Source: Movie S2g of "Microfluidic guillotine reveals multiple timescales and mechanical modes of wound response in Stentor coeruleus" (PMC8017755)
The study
The authors cut Stentor cells with a microfluidic "guillotine", follow how the cells respond and heal, and use two chemical treatments to ask which cell components contribute.

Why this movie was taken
It is part of checking what the treatments do to cilia. It shows the body cilia of unwounded cells; a companion movie shows wounded cells. Three panels are stacked: top, untreated control; middle, NiCl2 (treatment: 25 µM for 5 h), chosen because it was reported to act on cilia in other ciliates; bottom, KI (treatment: 1% for 5 min, then washed), chosen because it was reported to act on the contractile fibres (myonemes) of Stentor. The images are high-speed, apparently transmitted-light, with no fluorescent marker. The printed clock runs from 0 to 499 ms; the recording rate for this movie is not stated separately (5000 fps is given for the cilia measurements). Scale bar 20 µm.

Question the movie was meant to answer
How do the body cilia of unwounded cells behave in each of the three conditions, and do the conditions differ?

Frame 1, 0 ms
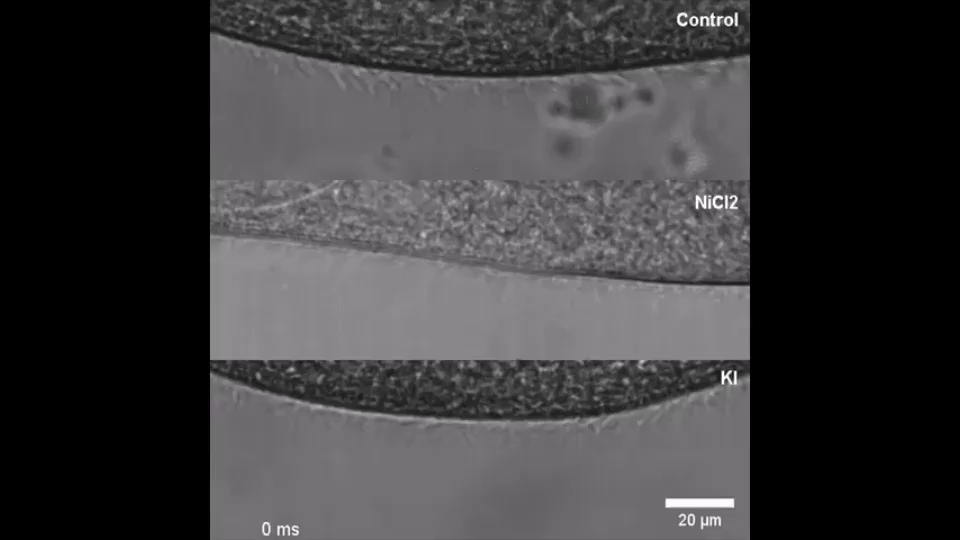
Each panel shows the flank of one intact Stentor, a single giant cell whose cortex carries longitudinal rows of body cilia. Each cilium is a membrane-covered microtubule axoneme rooted in a basal body. From work on cilia generally, axonemal dyneins use ATP to slide neighbouring microtubules, and anchoring turns that sliding into bending. Many cilia beating slightly out of phase with their neighbours push water along the cell for swimming and local flow. Beneath the cortex lie the myonemes, calcium-triggered contractile fibres that shorten the whole cell.

The experiment asks whether nickel, reported to act on cilia in other ciliates, stops this beat, and whether KI, aimed at the myonemes, spares it.

At 0 ms all three cells have a smooth, continuous margin and still carry cilia. Control cilia project as slanted hairs several micrometres long, pointing at varied angles, as expected if caught at different beat phases. KI cilia look similar, clearest where the margin curves away. The NiCl2 cell shows a shorter, fainter fringe, which could mean cilia lying against the surface, partial loss, or simply a different focal plane; its paler cytoplasm may likewise reflect thickness or lighting. A single frame cannot separate beating from arrested cilia, so motility remains open.

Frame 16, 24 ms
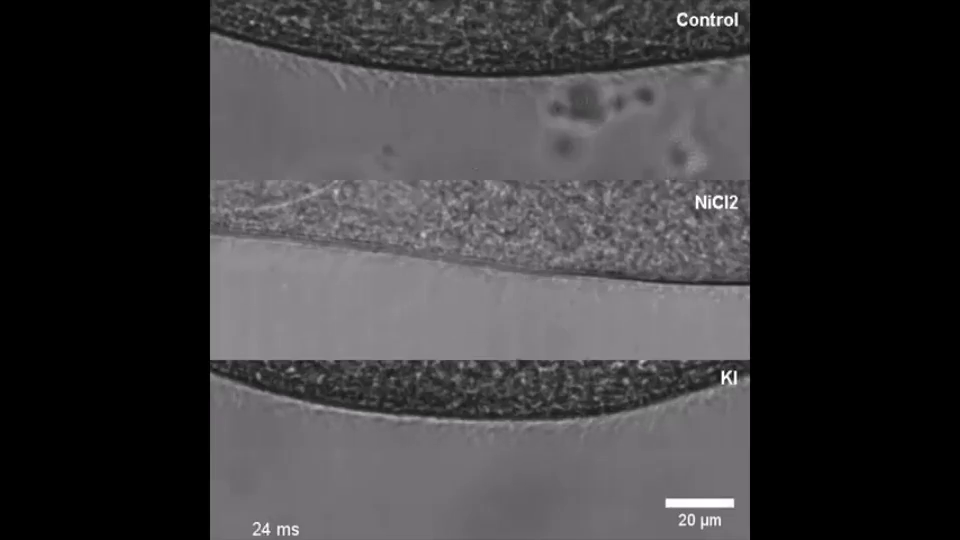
Cilia on the control and KI cells are actively bending. Between 0 and 24 ms the slanted control cilia change angle and regroup along the flank, and on the KI cell the hooked cilia near the rising part of the margin give way to a straighter, more evenly projecting fringe. The cell margins and cytoplasmic granules stay in place, so this is movement of the cilia themselves, not swimming or whole-cell contraction. Dynein-driven sliding in each axoneme is the likely motor. Body cilia of other ciliates often beat at roughly 10–30 Hz, so this interval probably covers only part of a cycle, too little to compare rates.

The NiCl2 cell's short fringe shows no clear displacement. That fits cilia that are stalled or very slow, perhaps because nickel impairs dynein-driven bending, but cilia this faint could hide small strokes. KI has evidently not abolished ciliary motility.

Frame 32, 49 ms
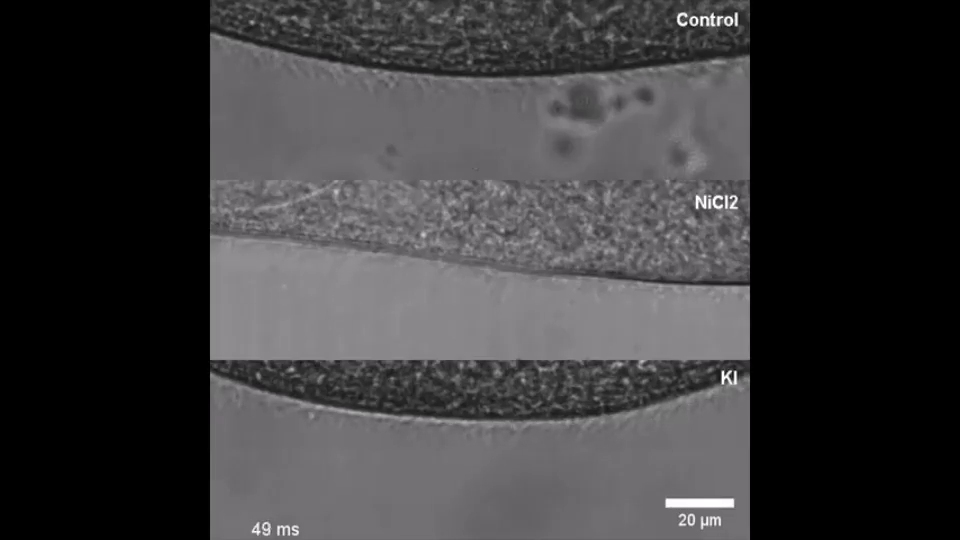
Control cilia go on through their stroke. The group that stood well out from the flank at 24 ms stays extended for the first few milliseconds, then changes slant, and by 49 ms has become a shorter fringe close to the surface. This may be the recovery phase, when ciliate cilia typically bend low over the cortex to limit backward drag, though cilia swinging out of focus would also look shorter. A small particle near this flank drifts about 1 µm along the cell, consistent with cilia-driven flow, but one particle cannot exclude background drift.

KI cilia also keep changing angle. Near the rising margin, distinct slanted cilia around 33 ms give way to a finer, shorter fringe, so dynein-driven bending evidently continues after KI.

The NiCl2 fringe keeps the same short projections in the same places throughout. Persistence over about 50 ms strengthens the case for arrested or very slow cilia, although faint strokes could still be missed. Beat rates cannot yet be compared.

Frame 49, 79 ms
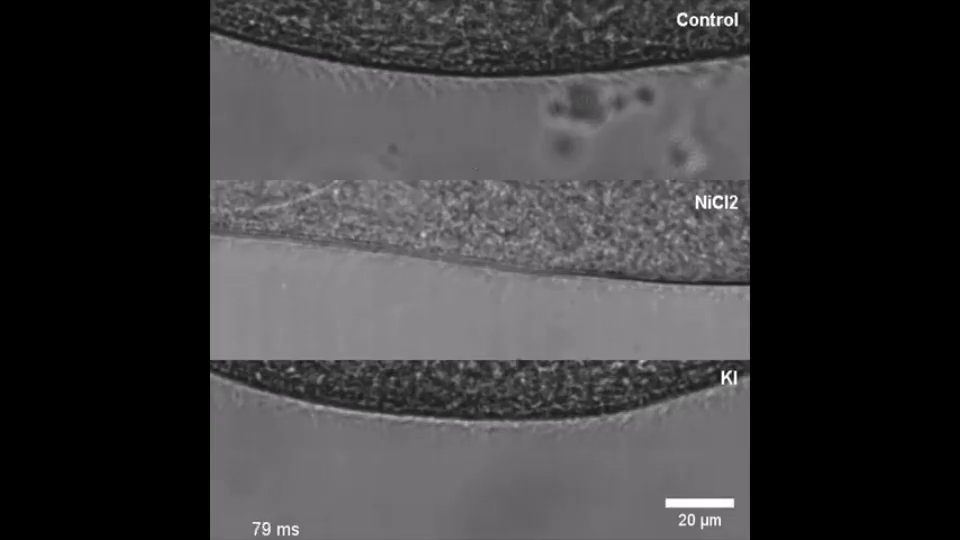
Control and KI cilia extend again after lying low, so both keep bending rather than making a single stroke. Control cilia that lay short and close to the flank at 49 ms stand out again as distinct slanted hairs by 79 ms, much as they did around 24 ms. On the rising margin of the KI cell, a fine fringe gathers into bold, slanted cilia around 66-68 ms, then becomes finer and shorter again by 79 ms. Similar slanted cilia appeared there near 33 ms. Dynein-driven sliding is the likely motor in both cells. A single reappearance does not define a period, however, because neighbouring cilia overlap along the margin and the hairs that return need not be the same ones, so neither rate can be given and none can be compared.

The NiCl2 cilia keep the same short, scattered projections while both other fringes have reorganised. Active beating at a pace like theirs is therefore unlikely, and arrest or severe slowing fits better. Whether nickel acts on dynein itself or on its ionic control cannot be seen here.

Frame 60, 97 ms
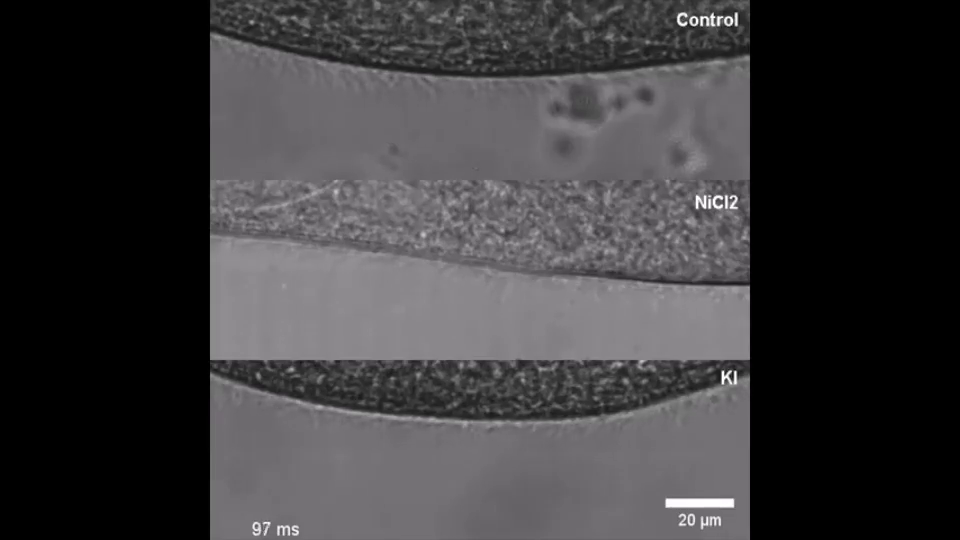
KI cilia continue to bend, and different stretches of the rising margin do different things. At about 89-93 ms a small group partway up the margin separates into distinct, slanted cilia and stays out to 97 ms, while those at the base have sunk to a low, fine fringe. Neighbouring groups are therefore out of phase, and the margin cannot be read as one oscillator. The bold cilia of 66-68 ms stood both at the base and partway up, so the interval to this new group does not measure a beat period.

Control cilia also change slant and grouping along the flank but never all flatten together, as expected if neighbours beat out of phase. Their period is unclear too.

The NiCl2 cilia hold the same short projections in the same places. With nearly 100 ms of stillness, during which both other fringes have rearranged, arrest or very severe slowing is now the better reading, although small strokes in so faint a fringe could escape detection.

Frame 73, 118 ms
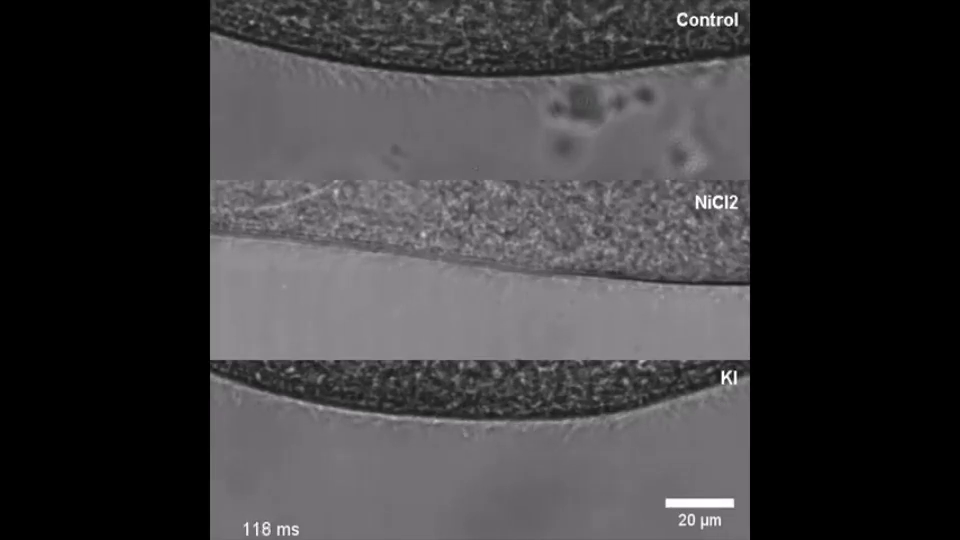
KI cilia keep exchanging postures along the flank. Around 99-104 ms, distinct cilia project from the middle and upper rising margin. By 112-118 ms, the longest slanted cilia stand nearer its base, where the margin starts to climb. The shift in place could be a phase lag between neighbours, whether they are coupled through the water or through fibres between their basal bodies; in Stentor's membranelles, basal connections are thought to matter for such coordination (PMC7017328). One pass does not establish a travelling wave or its direction.

Control cilia keep changing slant and spacing along the flank, with neighbours at different angles, so dynein-driven bending continues there, though no period can be read.

The NiCl2 fringe still holds the same short projections at the same sites. The whole picture is refreshed near 100 ms, and the same projections return afterwards, so their fixity is not just image detail carried over from earlier frames. Apparent arrest now extends to nearly 120 ms.

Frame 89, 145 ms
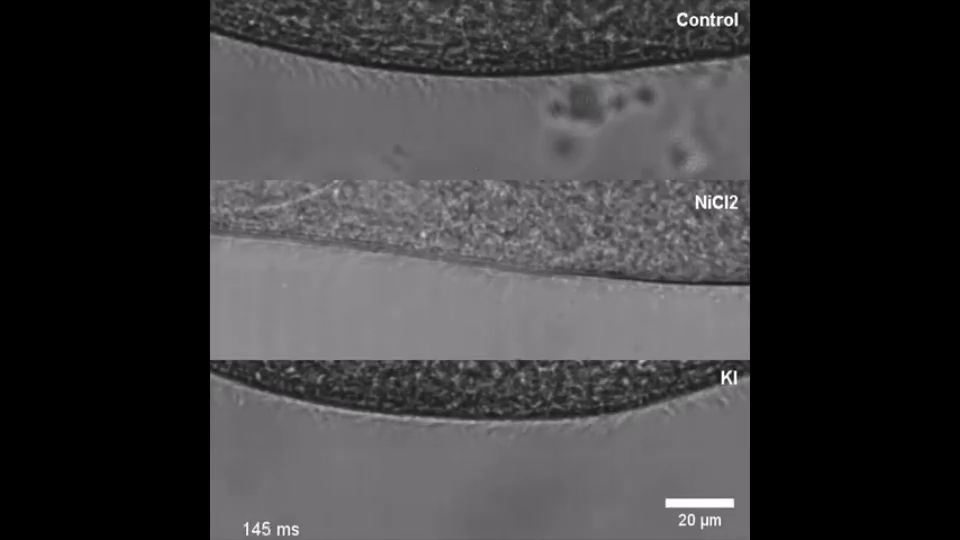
KI cilia keep bending, and different stretches of the flank change at different times. Long, slanted cilia lean out near the base of the rising margin at 118-124 ms; one of them holds nearly the same posture until about 135 ms, while its neighbours become less distinct. Cilia partway up the margin gather from about 137 ms and stand out as separate slanted hairs at 141-145 ms, as the base grows quieter. The change of prominence from base to higher margin supports a phase difference between neighbours, possibly metachronal, but gives no direction. A cilium that holds one posture for more than 15 ms while others move also suggests that the cilia are not beating as one regular train.

Control cilia keep changing slant and spacing, so dynein-driven bending continues there too, without a readable period.

The NiCl2 projections stay fixed through nearly 150 ms, while the other two fringes have been rearranged several times over. That still favours arrest.

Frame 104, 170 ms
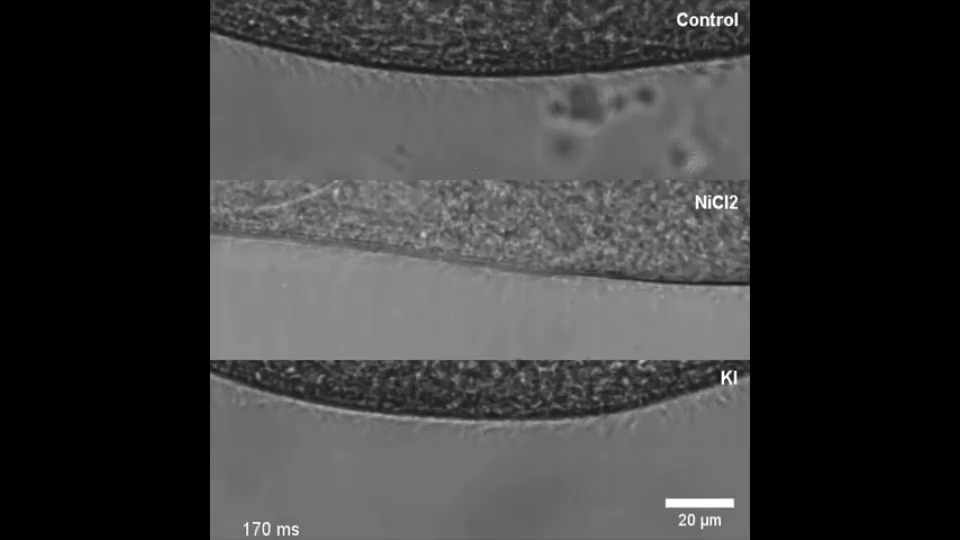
KI cilia become prominent again at the base of the rising margin. The group partway up, boldest at about 143-145 ms, becomes less prominent, and by 166-170 ms broad, slanted cilia stand out near the base, where long cilia last projected at 118-135 ms. Motility therefore persists after KI, and the two stretches of margin again differ in phase. Which individual cilia have returned cannot be told, so the interval does not give a beat period.

Control cilia also change slant, with a distinct group on the flank becoming finer and lower by 170 ms. The nearby particle drifts a further 0.7 µm or so along the cell, consistent with cilia-driven flow.

NiCl2 cilia keep their short projections in place. A bright speck outside that cell also stays put, as expected if stalled cilia move no water, though it could be stuck to the glass.

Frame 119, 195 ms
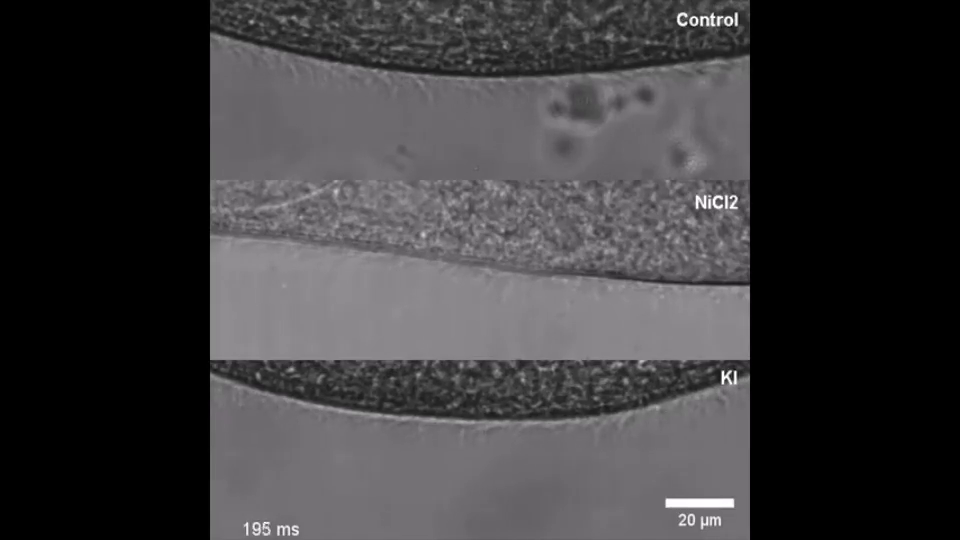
KI cilia at the base of the rising margin stay extended for most of this interval. The broad, slanted group there is boldest at about 180-190 ms, changing angle, and looks thinner and less grouped by 195 ms. Cilia higher up remain comparatively short. The base group has been visible for some 25-30 ms, either because single cilia hold an extended posture or because several overlap there at slightly different phases; the images cannot separate these.

Control cilia behave similarly. Most of the flank is still fine and low, but a few hairs on its upper part lengthen and hold a slanted posture from about 183 ms to 195 ms. This is consistent with some cilia extending, driven by dynein, while their neighbours stay near the surface. The nearby particle drifts about 0.5 µm.

NiCl2 cilia keep the same short projections for nearly 200 ms, so sustained arrest remains the best reading.

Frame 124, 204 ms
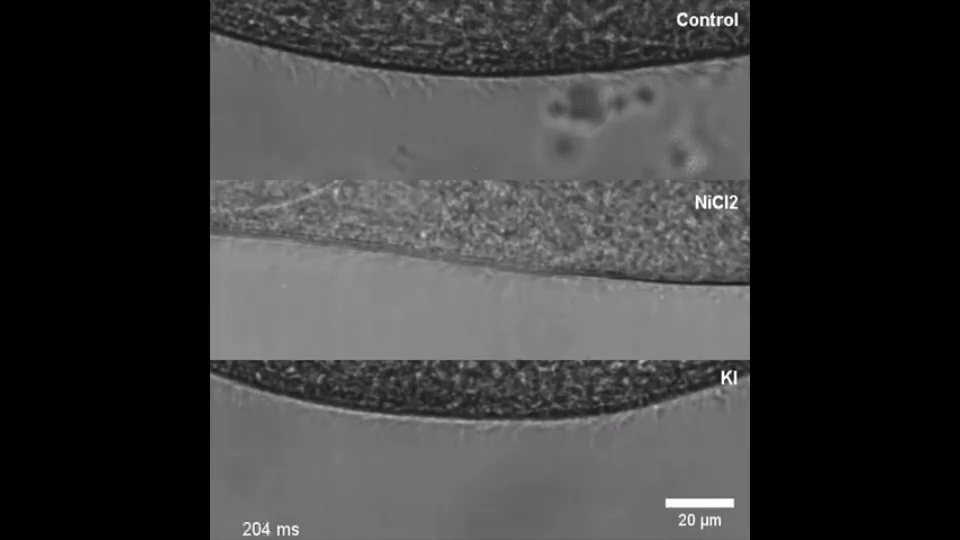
Control cilia include several that are now clearly extended. Slanted hairs on the upper flank persist from 195 ms, and by about 200 ms a long, hooked pair also stands out farther down the flank. Their curvature is what dynein sliding produces when it acts unevenly along an axoneme, but a static curve does not show a bend travelling.

KI cilia keep moving too. Near the base of the rising margin, one long cilium stands almost perpendicular to the surface by 197 ms and is still extended, swinging only slightly, at 204 ms, while its neighbours stay slanted. A single cilium can therefore remain extended while others sweep. The whole picture is refreshed at about 195-203 ms, so how suddenly these hairs appeared cannot be judged.

NiCl2 cilia hold the same short projections across that refresh, and the speck outside that cell has not visibly shifted, so continued arrest still fits best.

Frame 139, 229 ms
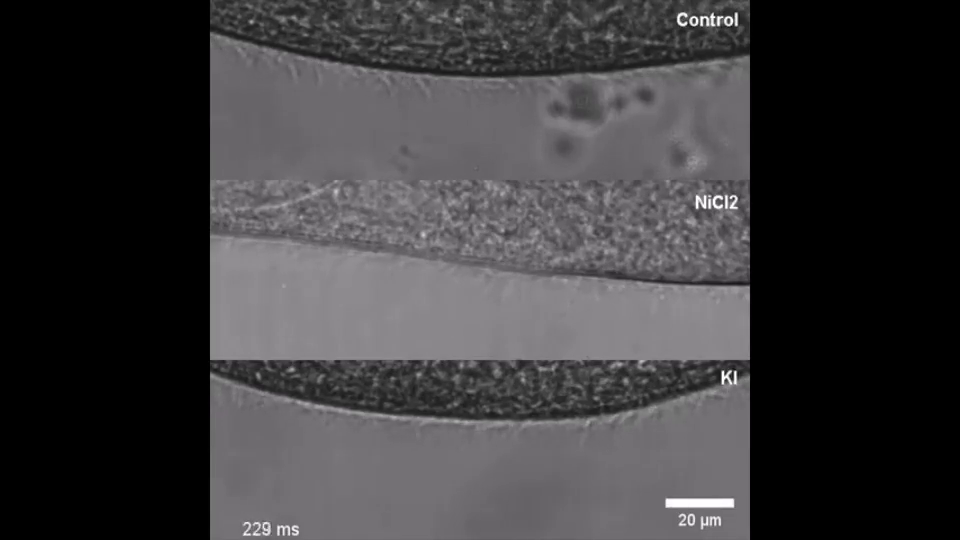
KI cilia at the base of the rising margin include one that stays out for the whole interval. A long, thin cilium near the base, already extended at 204 ms, keeps projecting through about 230 ms while swinging only slightly. Shorter, slanted cilia beside it are least distinct near 208 ms and become bolder by 226-229 ms. A cilium that holds its posture for 25 ms or more while its neighbours change is difficult to fit to a fast, uniform beat, and suggests that individual body cilia pause or move slowly between strokes.

Control cilia hold too. The slanted hairs on the upper flank and the hooked pair farther down stay extended throughout, with small changes of angle, and at 229 ms still resemble their 204 ms posture. This is persistence, not a completed cycle. The small particle drifts about 0.6 µm farther while the larger debris stays put, favouring local cilia-driven flow over stage drift, though the debris may be stuck.

NiCl2 cilia still hold their short projections, extending the apparent arrest to nearly 230 ms.

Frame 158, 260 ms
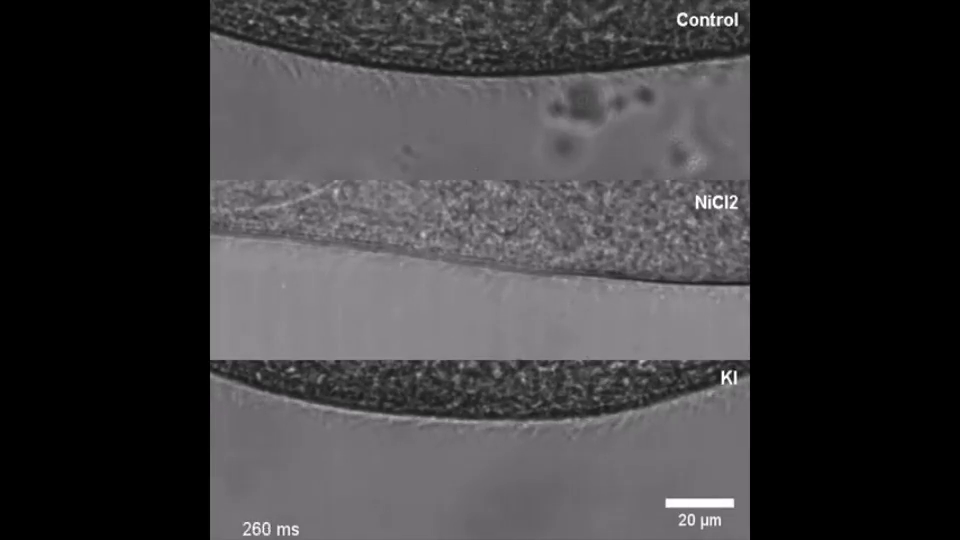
KI cilia divide their activity along the rising margin. At the base, slanted tufts remain extended from 229 to 260 ms, shifting angle but never flattening fully. Partway up, the fringe sinks and becomes fine by about 250-260 ms. Near the upper end, cilia that were short at about 245 ms project clearly by 260 ms. Groups a few tens of micrometres apart are thus in different phases, and the base gives no clean recovery from which to time a beat.

Control cilia also divide the activity. Hairs on the upper flank are at their most prominent around 240-266 ms, with one long slanted hair standing out from about 250 ms, while some cilia nearer the lowest part of the margin also project by 258-260 ms. Farther along the flank, the hairs of 229 ms become less distinct. This fits neighbours moving out of phase, though these postures do not reveal wave direction. The nearby particle drifts about another 0.9 µm.

NiCl2 projections stay fixed through 260 ms, so nickel's apparent block is sustained.

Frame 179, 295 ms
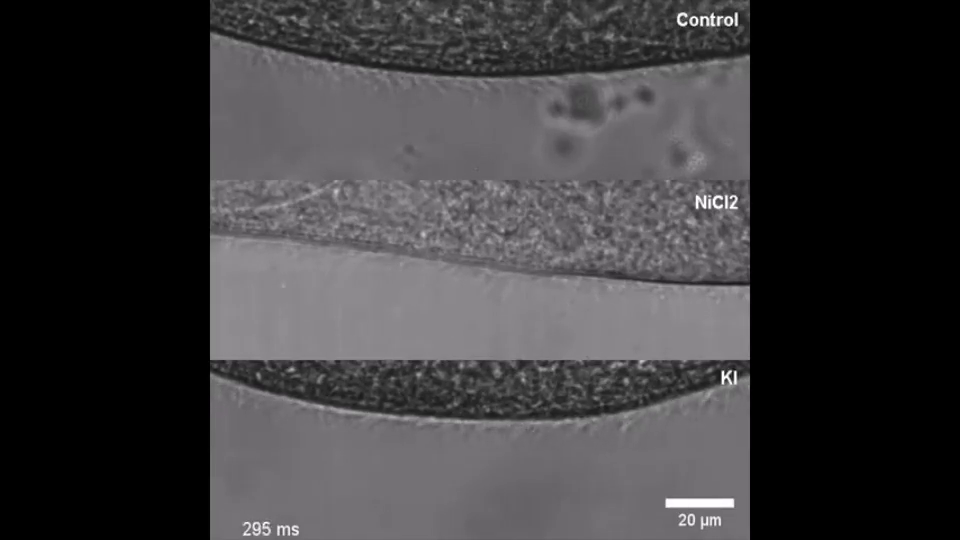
KI cilia at the base of the rising margin stay extended but change direction. Their long slanted hairs of 260-273 ms become steeper around 280-286 ms, and by 293-295 ms several converge into a bold tuft partway up the margin. The tuft probably reflects neighbouring cilia crossing or bending together rather than one thicker structure. The stretch above them sinks to its lowest, finest fringe at about 275-280 ms and then recovers, whereas cilia near the upper end are most prominent at about 283 ms, and those nearest the lowest part of the cell at about 270 ms. The margin therefore holds several groups at different phases rather than a single cycle of extension and recovery.

Control cilia also keep changing slant. The bold hairs on the descending flank at 260-266 ms are finer and lower by 291-295 ms, while slanted cilia remain visible nearer the lowest part of the margin, again showing neighbours out of phase. The nearby particle shifts by about 0.6 µm, so local flow past it is slow.

NiCl2 cilia hold the same short projections, still consistent with sustained arrest.

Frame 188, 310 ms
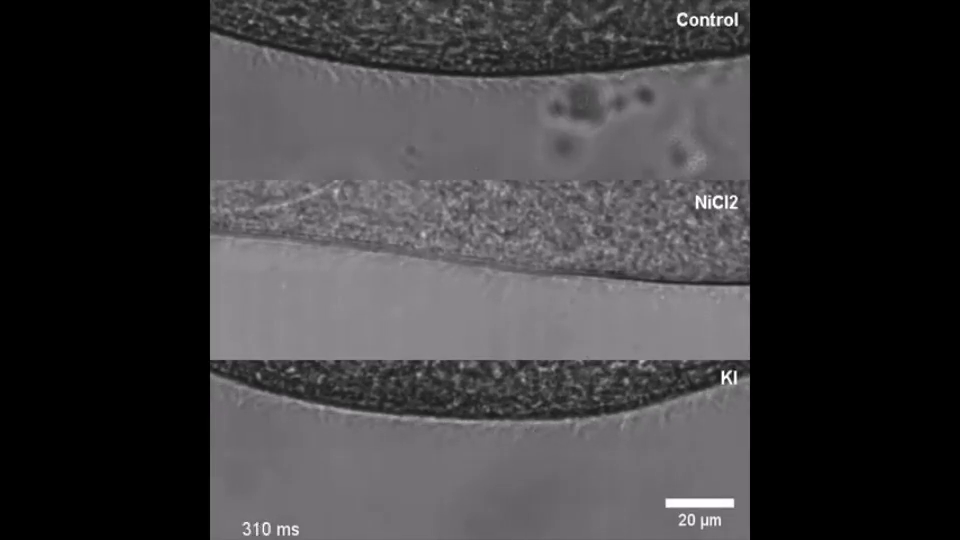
KI cilia on the rising margin now stand as separate, nearly upright hairs. In place of the leaning tuft of 295 ms, two long, upright cilia are visible from about 300 ms, and both hold nearly the same posture to 310 ms while neighbours higher up also become distinct. The breakup fits the reading that the tuft was several cilia bunched together.

Control cilia on the descending flank, fine and low at 295 ms, appear as long, curved, separate hairs from about 301 ms and also hold to 310 ms, so active bending has probably lifted this group again. Both changes fall where the whole picture is refreshed, at about 297-302 ms, and the NiCl2 panel flickers at the same moment. The new postures are real because they last, but their apparent suddenness says nothing about stroke speed or about power and recovery strokes.

The nearby particle drifts about 0.6 µm, consistent with modest local flow. NiCl2 cilia keep the same short projections after the refresh, and the speck outside that cell stays put, extending the apparent arrest past 300 ms.

